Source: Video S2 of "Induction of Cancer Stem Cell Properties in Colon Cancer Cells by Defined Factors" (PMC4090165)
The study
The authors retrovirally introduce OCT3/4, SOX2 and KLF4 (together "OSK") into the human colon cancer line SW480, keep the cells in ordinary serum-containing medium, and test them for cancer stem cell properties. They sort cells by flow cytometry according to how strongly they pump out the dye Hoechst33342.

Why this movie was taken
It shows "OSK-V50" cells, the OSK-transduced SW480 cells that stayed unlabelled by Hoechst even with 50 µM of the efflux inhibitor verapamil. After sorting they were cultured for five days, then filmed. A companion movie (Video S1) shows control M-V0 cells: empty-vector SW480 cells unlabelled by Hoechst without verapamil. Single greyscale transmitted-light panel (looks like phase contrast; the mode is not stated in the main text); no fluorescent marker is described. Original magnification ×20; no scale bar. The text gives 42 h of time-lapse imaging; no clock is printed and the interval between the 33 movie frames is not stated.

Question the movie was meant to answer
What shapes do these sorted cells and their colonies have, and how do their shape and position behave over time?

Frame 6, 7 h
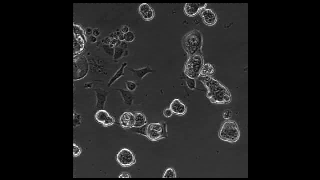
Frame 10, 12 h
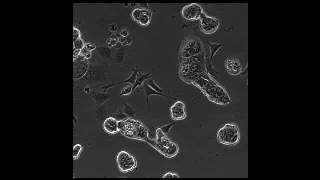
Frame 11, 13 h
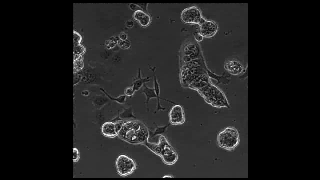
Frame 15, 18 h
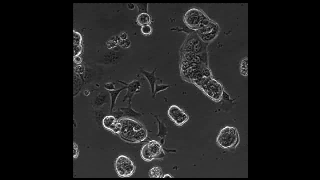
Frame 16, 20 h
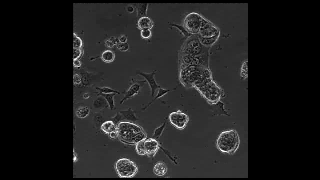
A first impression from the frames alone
Loose round cells land on an adherent tail, become enclosed by one smooth outline, and later show crescents: candidate cell-in-cell assembly. Seen: the granular pair lies above the strand at 5 h and sits on it by 7 h. At 8 h a continuous thin edge runs beneath the pair from the doublet to the large cell. By 9 h one oval outline surrounds both, and by 13 h it holds rounded domains edged by bright crescents, which remain visible in some form to about 25 h. Known: cells internalised by entosis or engulfment can lie in large vacuoles with crescent-shaped gaps. Inference: the flat tail or a hidden flat cell may have wrapped around the arrivals, so this 'colony' may have begun by capture rather than clonal growth. Ordinary compaction with fluid-filled gaps remains a strong alternative.

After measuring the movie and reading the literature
Round cells merge onto a neighbour's tail
In one film of colon cancer cells given three reprogramming factors, a few round cells settle on a stretched neighbour's tail and join it in one smooth oval clump with bright curved marks that fade; the film looks more like cells packing together than one swallowing another, but it cannot tell the two apart.

The deciding tests, a z-stack with membrane colours and a vacuole marker, cannot be run on this film, and one test went against the simplest reading. So whether cells were enclosed stays open. Everything below rests on one cluster in one movie.

The joining event is real. At frames 4-5 a thin process links a bright doublet to a spread, tethered unit (range 29 grey levels; null maxima 8-12). A granular body and a bright round cell lie above it at frame 5, and two round cells sit on its line at frame 6; their identity is not tracked. A strong edge runs beneath them at frames 7-8 (73-84, null below 9), and one oval outline follows.

The crescents are weaker. They are a few pixels wide, clearest at about frames 11-15, and no spot of three pixels or more remains at frames 16-17. A ring and crescent already sits in the tethered unit at frames 3-7, before the oval exists, so such marks do not by themselves signal capture. Yet they are not a general feature of compacted colonies: the merged right column and the lower round colony show none in frames 8-17. That counts against ordinary gaps and leaves room for enclosure or for dying, vacuolated arrivals.

For packing of neighbours: the tethered unit rounds up at frames 13-15, held by a thread, while the oval persists, and later rejoins it; its body was not the wrapper. Lobes lie side by side at frames 18-24, though division could have made them. One other chain in this field, the right column, merges in at least two joins. In the control, 0 of 1 movies repeats the sequence; one large body cups small cells, which later lie along its rim.

The authors describe changing shapes, mobility and flat colonies. Fig. 5B shows this cluster without comment, and its hour labels match frames 1, 3, 5, 7, 11, 17, 23 and 27, so the supplied hours are unsafe; Methods S1 gives yet another schedule. Figs 4, 7, S1 and S8 are stills.

Entosis is already filmed in adherent HCT116, and its accepted criteria are not met here. Coalescence and aggregation are known. I put compaction at 62%, enclosure 18%, vacuoles or dying cells 17%, overlap 3%. What remains is one uncommented example of a cluster growing partly by joining. It does not show that the colony is non-clonal, because the arrivals may be kin.

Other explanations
1. Enclosure or entosis by a flat cell within or under the oval: about 18%. For: one outline within about two frames; crescents specific to this cluster rather than to compacted clusters measured; adherent entosis is filmed in HCT116. Against: no arrival is seen inside a resolved host; spots are few-pixel, shift and vanish; lobes lie side by side later.
2. Vacuoles or dying granular cells in the cluster: about 17%. For: the arriving body is bright and speckled at frames 5-10, and its bright pixels decline from 31 to 2, which would also fit loss or digestion of a dying cell; speckled round bodies persist elsewhere. Against: the cluster stays lobed and intact.
3. Optical overlap only: about 3% for the merger, which persists over many frames; individual crescents could be refractile halo.

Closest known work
Nearest, opened: PMC5505699, mitosis-driven entosis filmed in adherent HCT116 and MCF7. Same: adherent colon carcinoma and neighbour uptake. Differs: inner and outer cells are identified; here neither is resolved and no mitosis is tied to the event. PMC7563411 (opened): entosis needs a cell in a cell, a vacuole and a crescent NUCLEUS of the host; not met here. PMC5338862 (opened): melanoma cells and aggregates coalesce in Matrigel along projections; same type of joining, different cancer and 3D. PMC7865010 (opened): aggregation confounds clonality in MCF7 mammospheres; suspension. PMC11379671 and PMC8358442: search results only. Left as new: only one filmed example of joining along a tail in OSK-V50 SW480 cells, uncommented by the authors.

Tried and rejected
Segmentation at a check found nothing and was discarded; at a check it joined oval, doublet and tethered unit, so its areas are not used. Phase-correlation drift used a patch with moving cells and is not relied on. Cross-movie bright-interior fractions (35% of object-frames here, 97% in Video S1) are confounded by small halo-bright cells and support no claim. The expectation that crescents recur in other compacted colonies failed at a check and lowered the compaction estimate from 75% to 62%. No repeated frames: consecutive differences 5.96-9.33.

